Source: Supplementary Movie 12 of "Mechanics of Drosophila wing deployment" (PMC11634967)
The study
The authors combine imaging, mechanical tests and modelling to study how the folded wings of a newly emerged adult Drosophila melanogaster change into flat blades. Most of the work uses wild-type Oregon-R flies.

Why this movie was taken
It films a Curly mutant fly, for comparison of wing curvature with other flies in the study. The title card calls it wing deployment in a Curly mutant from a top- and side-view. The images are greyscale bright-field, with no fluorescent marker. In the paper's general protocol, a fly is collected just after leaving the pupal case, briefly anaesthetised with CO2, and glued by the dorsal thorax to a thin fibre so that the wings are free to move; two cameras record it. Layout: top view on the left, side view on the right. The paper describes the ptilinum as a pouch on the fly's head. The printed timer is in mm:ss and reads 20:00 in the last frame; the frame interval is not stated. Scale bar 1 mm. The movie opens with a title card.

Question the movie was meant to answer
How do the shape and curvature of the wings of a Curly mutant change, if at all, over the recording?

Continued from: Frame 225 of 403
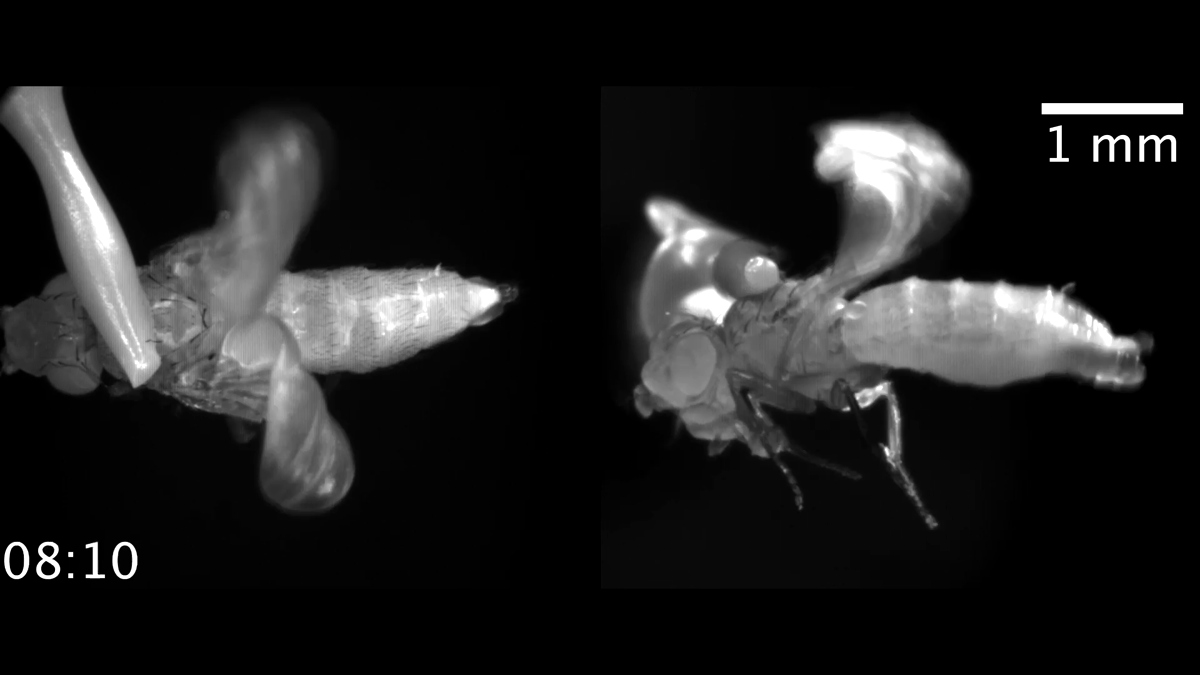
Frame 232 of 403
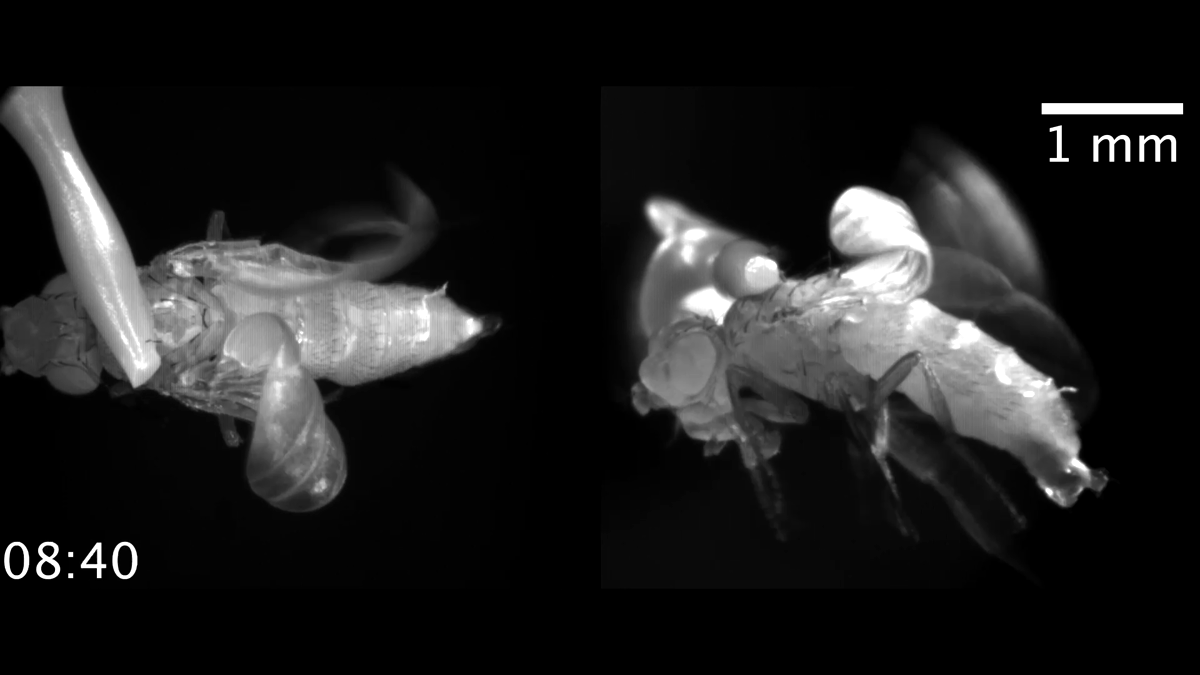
The Curly fly lowers its raised wings and then moves just one of them, while the blades keep their curl, as expected of sheets that spring back to a preferred bent shape. By 08:20 both wings are down again, and the near wing has returned to the same rolled scoop it had before the raise. This answers the doubt left at 08:10: the blurred upright posture involved no lasting uncurling.

Both wings then stay almost still until 08:30. By 08:40 the far wing has swung back along the abdomen, its blurred outer part still hooked, while the near wing hardly changes. Haemolymph pressure is shared through the body, so such a fast one-sided movement is better explained by hinge muscles, or perhaps a push from a hind leg, although contact cannot be resolved.

The abdomen begins bending down at 08:30 and is steeply flexed by 08:40 as the legs move, probably a struggling or grooming posture rather than a pumping stroke.

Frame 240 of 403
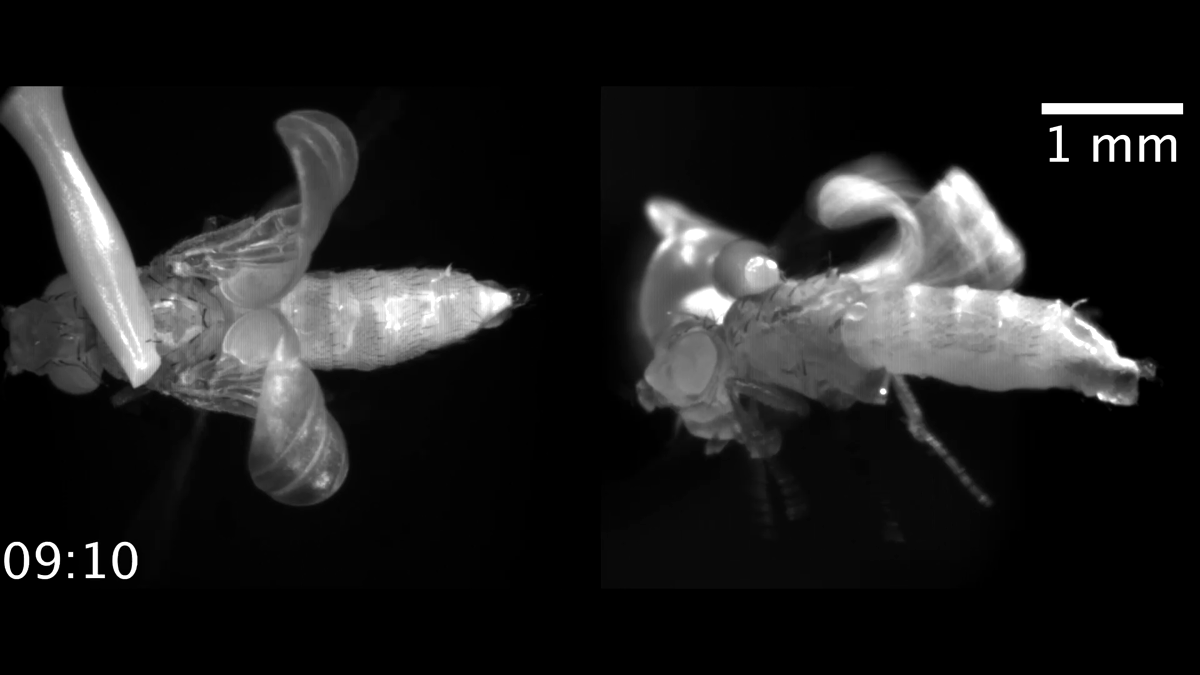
The Curly fly swings its far wing out again and briefly lifts the near one while both blades keep their bend, so repeated movement still fails to straighten the mutant curl. The far wing stays folded back along the abdomen from 08:40 to 09:00, lying lower at 08:50 and rising again by 09:00, and by 09:10 it points outward with its tip still recurved. From above the near wing keeps its rolled scoop throughout. At 09:10 the side view catches the near blade raised and moving, with a hooked profile opening toward the head; this supports a concave dorsal surface, although motion blur prevents any measure of curvature.

Such quick, reversible swings again fit hinge muscles better than fluid flow. The hind legs stretch back around 09:00, so a push from a leg remains possible, but contact is not resolved. The abdomen stays steeply flexed until 09:00 and is nearly level by 09:10, so its apparent lengthening from above is mostly a change of tilt and not evidence of renewed pumping. The ptilinum, still only partly deflated, does not refill either.

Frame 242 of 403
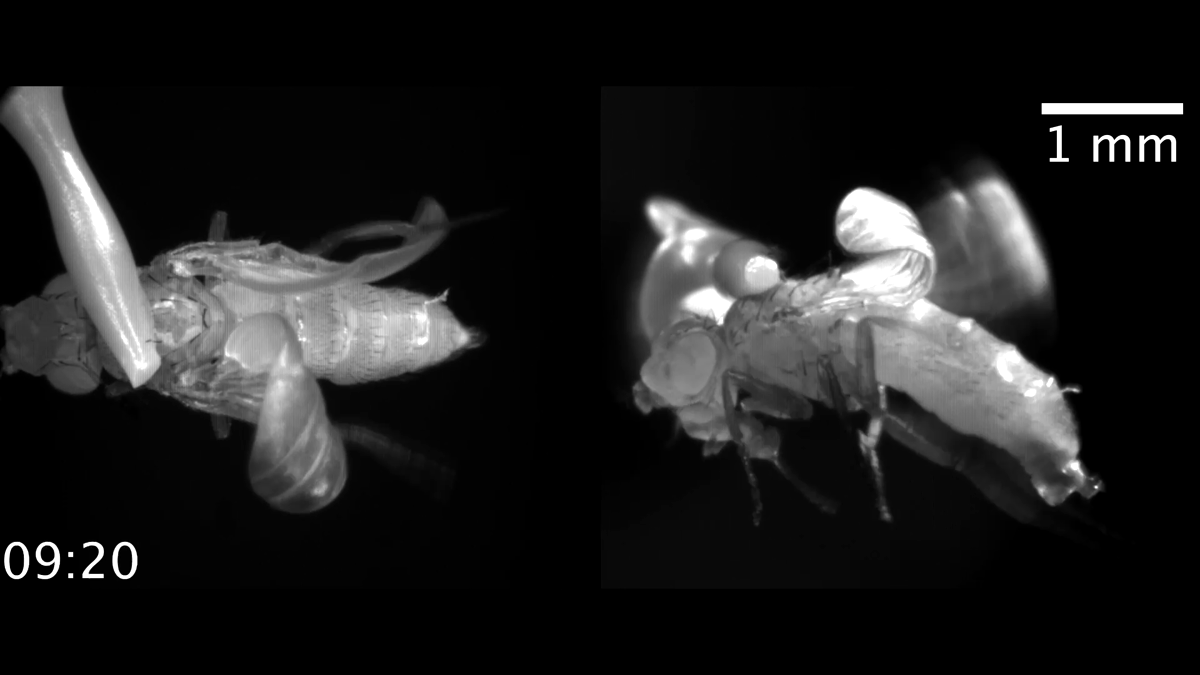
The Curly fly swings its far wing back along the abdomen yet again, while the near wing stays out and, now sharp in profile, gives the clearest evidence so far of how strong the curl is. From the side the near blade runs backward from its hinge, then doubles back toward the head in nearly a half-turn, with its hollow opening forward. This supports a concave dorsal surface. Fine creases follow the blade around the bend, so the wing is not yet a smooth sheet; they may be pleats not yet fully opened, or wrinkles where the inner surface is squeezed by the curvature.

The far wing, though blurred from the side, still rises from the abdomen with an upturned tip. Its one-sided movement again fits hinge muscles better than shared haemolymph pressure. A hind leg trails back, so a push remains possible but is not seen. The abdomen flexes downward again, which accounts for its shorter look from above.

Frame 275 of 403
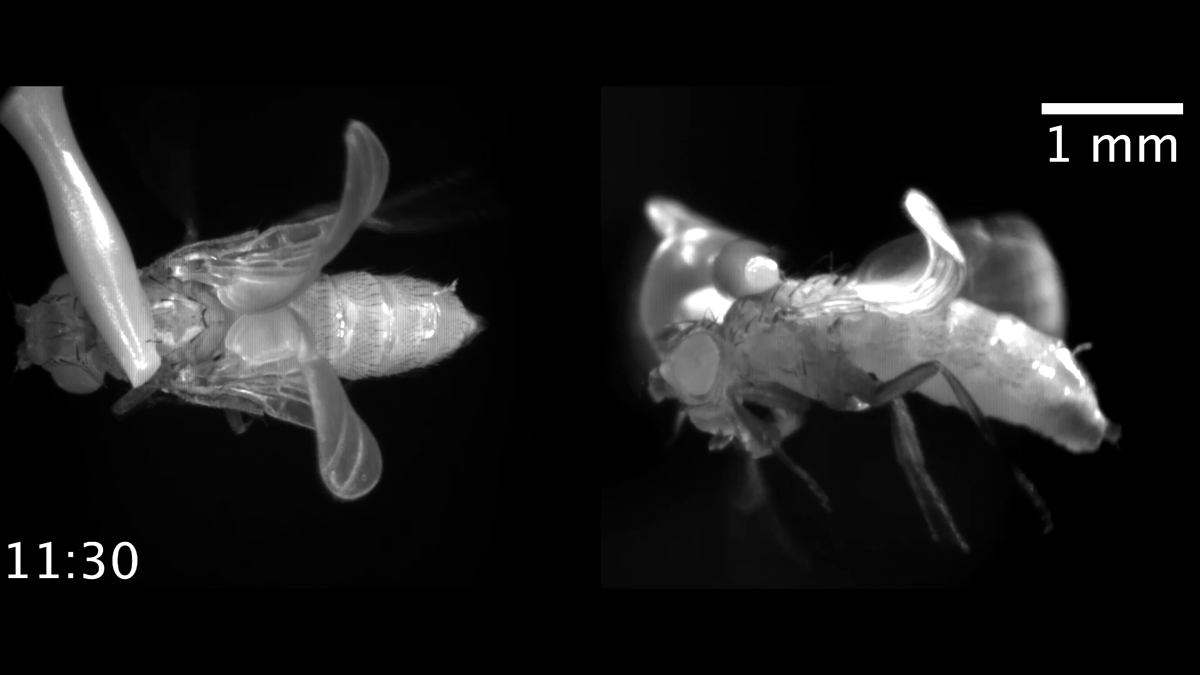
The ptilinum now collapses, and the Curly blades keep their bend, so the curl does not depend on the pressure that opened the wings. The dome on the head shrinks sharply by 09:30 and is nearly flat by about 10:20, a probable sign that haemolymph pressure has fallen. The fly goes on flicking its wings: the far wing is out again by 09:30, the near wing sweeps back along the abdomen at 09:40, both lie back at 10:10 with veins showing through thin blades, and the far wing moves again at 10:30 and 11:30. Each blade seen at rest afterwards is bent.

Alongside this, both outer blades narrow from above and their tips shift toward the tail, the near one by nearly 0.3 mm by 10:50. In profile the near blade's turn from base to tip falls from roughly 155° to 130°, its tip rising from over the base to stand nearly upright above the bend. The lengthwise curl may be easing a little as pressure falls and the blade rolls across its width. A twist at the hinge, turning the blade edge-on between flicks, could look similar, so this is not yet clear uncurling. Creases persist around the bend.

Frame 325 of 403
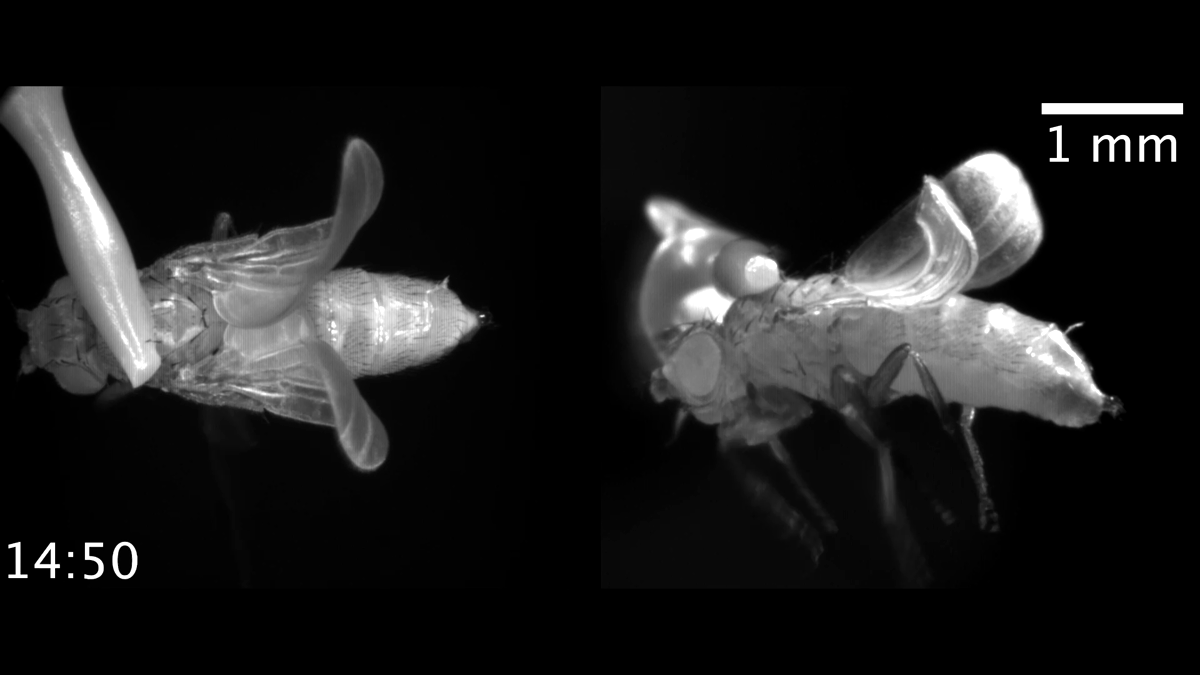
The Curly wings keep their strong upward bend through another flick and a sudden change of posture, so the mutant shape holds while the hinge moves. At 11:40 the near blade is swept low across the far one, thin enough for the structures behind to show through; by 11:50 both wings are back in place with the same hooked outline. Until 13:40 the far blade then drifts by only a few hundredths of a millimetre. Between 13:40 and 13:50, as the legs shift, both outer blades jump 0.1–0.2 mm toward the midline, and by 14:00 the far blade stands nearly 0.1 mm higher. The remaining rise to 14:50 adds only about 0.03 mm.

A step of this kind fits a hinge reset by muscles, or a push from a leg or the abdomen, better than slow stiffening of mismatched sheets. The near blade's basal part now slopes up more, exposing more of its hollow and making the sharp bend look like a broader arc, which is probably the same change of posture. The far blade carries only a few widely spaced lines, probably veins, so some of the creases around the near bend may also be veins. Neither cuticle bonding nor fluid loss is directly visible.

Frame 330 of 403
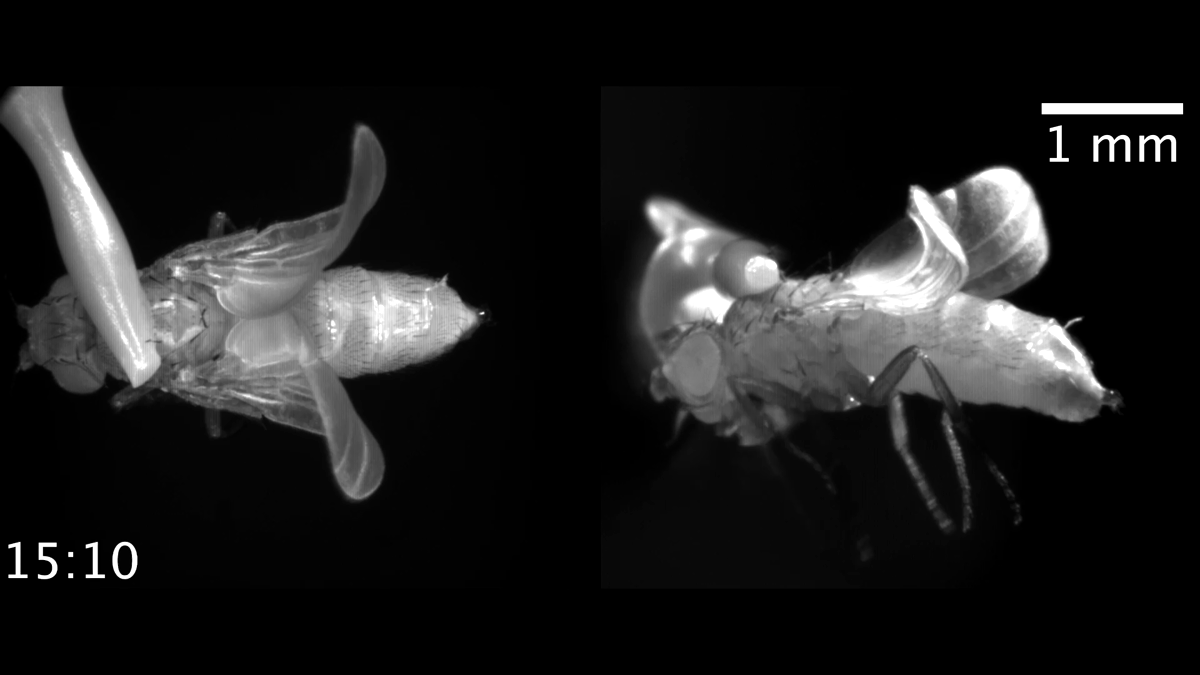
The Curly fly flicks its far wing back along the abdomen and out again within 20 seconds, and the blade comes back as strongly bent as before. At 15:00 the far wing appears at two heights in one blurred side view, so it moved during the exposure, while the near wing stayed put. The abdomen flexes down with it and the legs shift, then the abdomen is nearly level again by 15:10. Hinge muscles, or a push from a hind leg, fit this better than haemolymph flow.

Both wings settle in a new position: their outer blades lie about 0.1–0.2 mm further from the midline, the far blade sits lower, and the near tip is lower and closer to the head. This almost exactly undoes the step seen at 13:50, leaving both blades within about 0.05 mm of where they stood at 13:40, so that raised stance was wing posture and not a lasting change of shape. The curl itself survives, as expected if mismatched sheets now hold it elastically or are already stiffening.

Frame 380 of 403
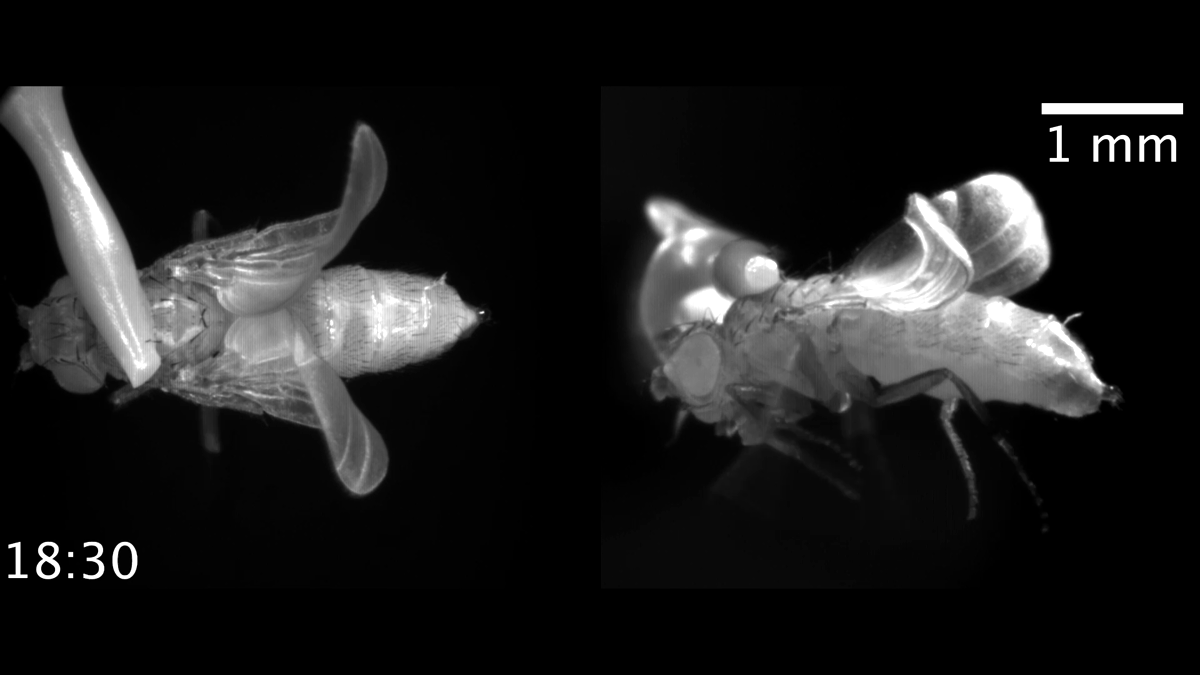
The Curly wings hold their upward bend almost unchanged for more than three minutes, so the mutant shape is now stable and shows no sign of relaxing toward a flat blade. No flick appears in the sampled views, and from above both outer blades stay within a few hundredths of a millimetre of their places. The legs keep stepping, and at 17:30 the abdomen dips by about 0.2 mm at the tail and recovers by 17:40 while the forelegs sweep rapidly under the head; neither blade moves measurably with it. The abdomen is therefore not propping the wings up, and the fly's activity is not visibly disturbing them.

The near blade shows slightly more of its hollow face around the bend, while the far blade's upper edge settles by about 0.05 mm. Such slight drift could come from a small hinge rotation or from slow creep as the cuticles lose fluid and stiffen. The raised stance of 13:50 to 14:50 does not return, which supports treating it as posture. A steady curl fits mismatched sheets at mechanical balance, but stillness alone cannot show that they have bonded or hardened.

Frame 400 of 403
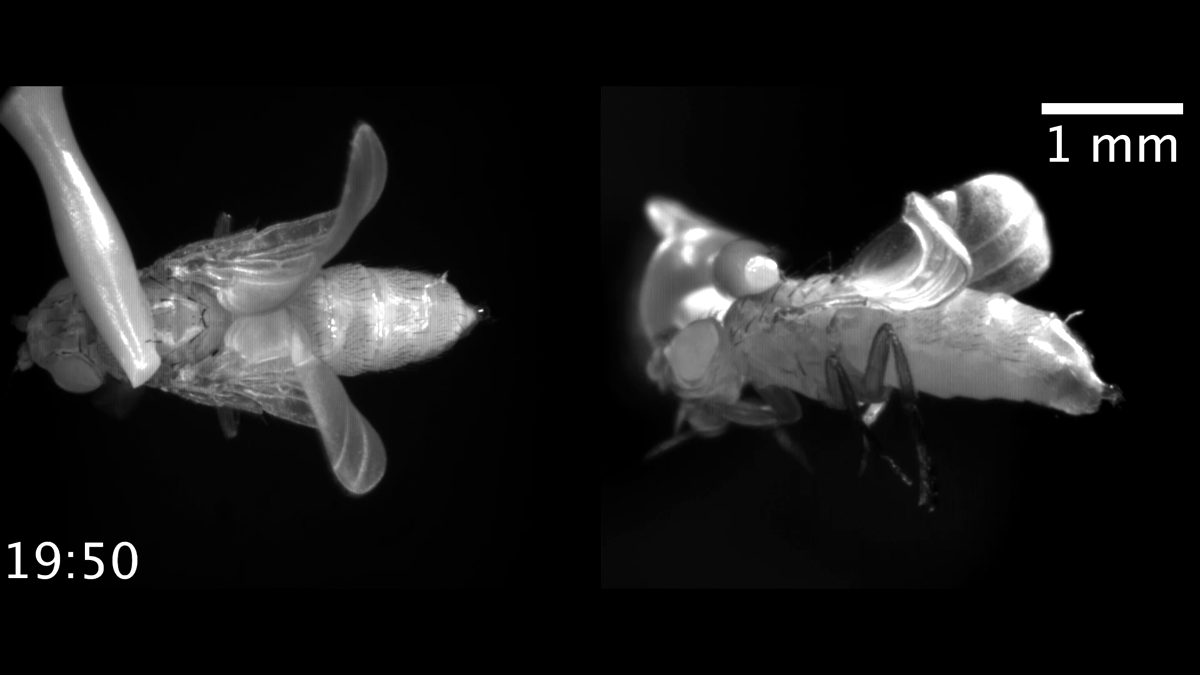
The Curly wings end this stretch as they began it, firmly bent upward, even though the fly is active enough to disturb any loosely held blade. The legs step repeatedly, and between 19:40 and 19:50 the fly turns its head, draws the hind legs in beneath the abdomen and brings the forelegs up under the head, perhaps in a grooming or struggling bout. Neither blade shifts visibly in either view, and the abdomen keeps its length and nearly its tilt, so there is no sign of renewed pumping.

For the movie's question, the curl appeared while the pleats were opening and the ptilinum was swelling, tightened in the far blade by about 05:30, and has survived the ptilinum's collapse, repeated swings and nearly five minutes of near-stillness since the last flick. That favours a mismatch between dorsal and ventral sheets already present during expansion, probably with less dorsal stretch, over a bend held up by pressure or made only in late drying. Lines still run through the basal blade, some of them veins, so flattening there may be incomplete. Bonding and hardening remain unseen.

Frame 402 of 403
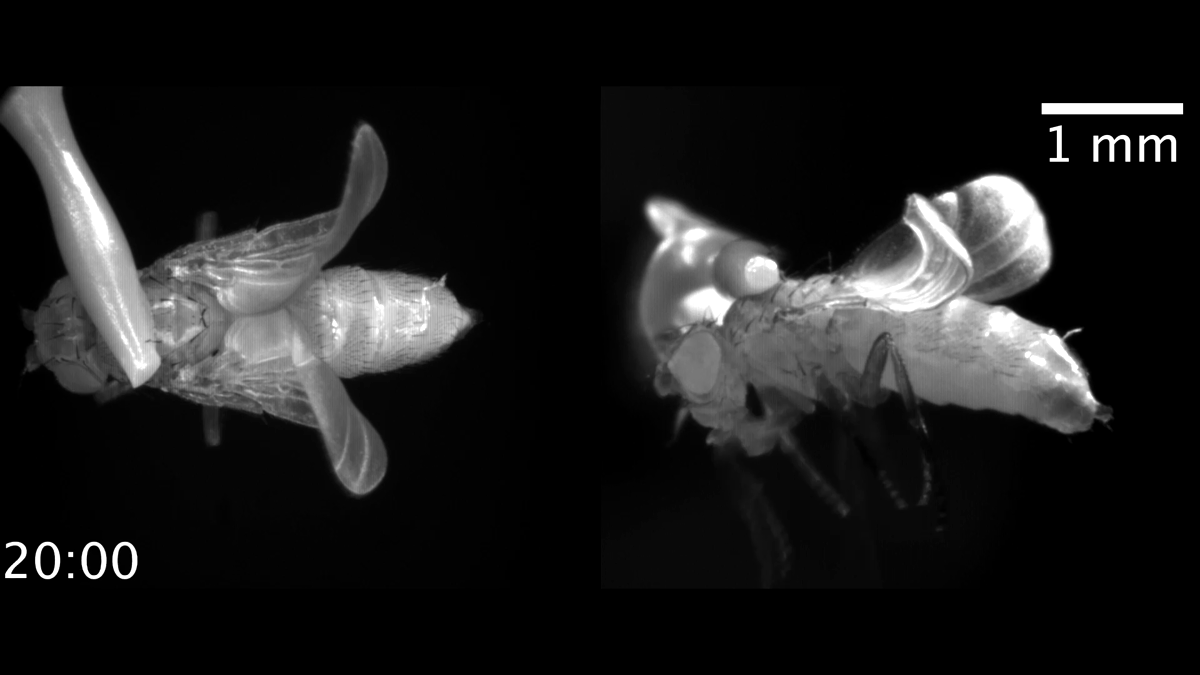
The Curly wings finish the recording with their upward bend unchanged while the body moves beneath them, so the blades now appear to hold their own shape. In the last ten seconds the fly tilts its head partly back down, lowers and spreads its forelegs, and tips its abdomen down by roughly 0.1 mm at the tail. Neither blade follows: the dropping abdomen merely uncovers a little more of the far wing's lower edge. As at 17:30, this argues against the abdomen propping the wings up. The abdomen keeps nearly the same length, so this is probably posture and not pumping, and the ptilinum stays deflated.

By 20:00, then, the mutant wing has opened but not flattened. Unequal dorsal and ventral sheets remain the likeliest cause, but Duox activity, cuticle bonding and hardening are not visible, and later drying could still alter the curve.

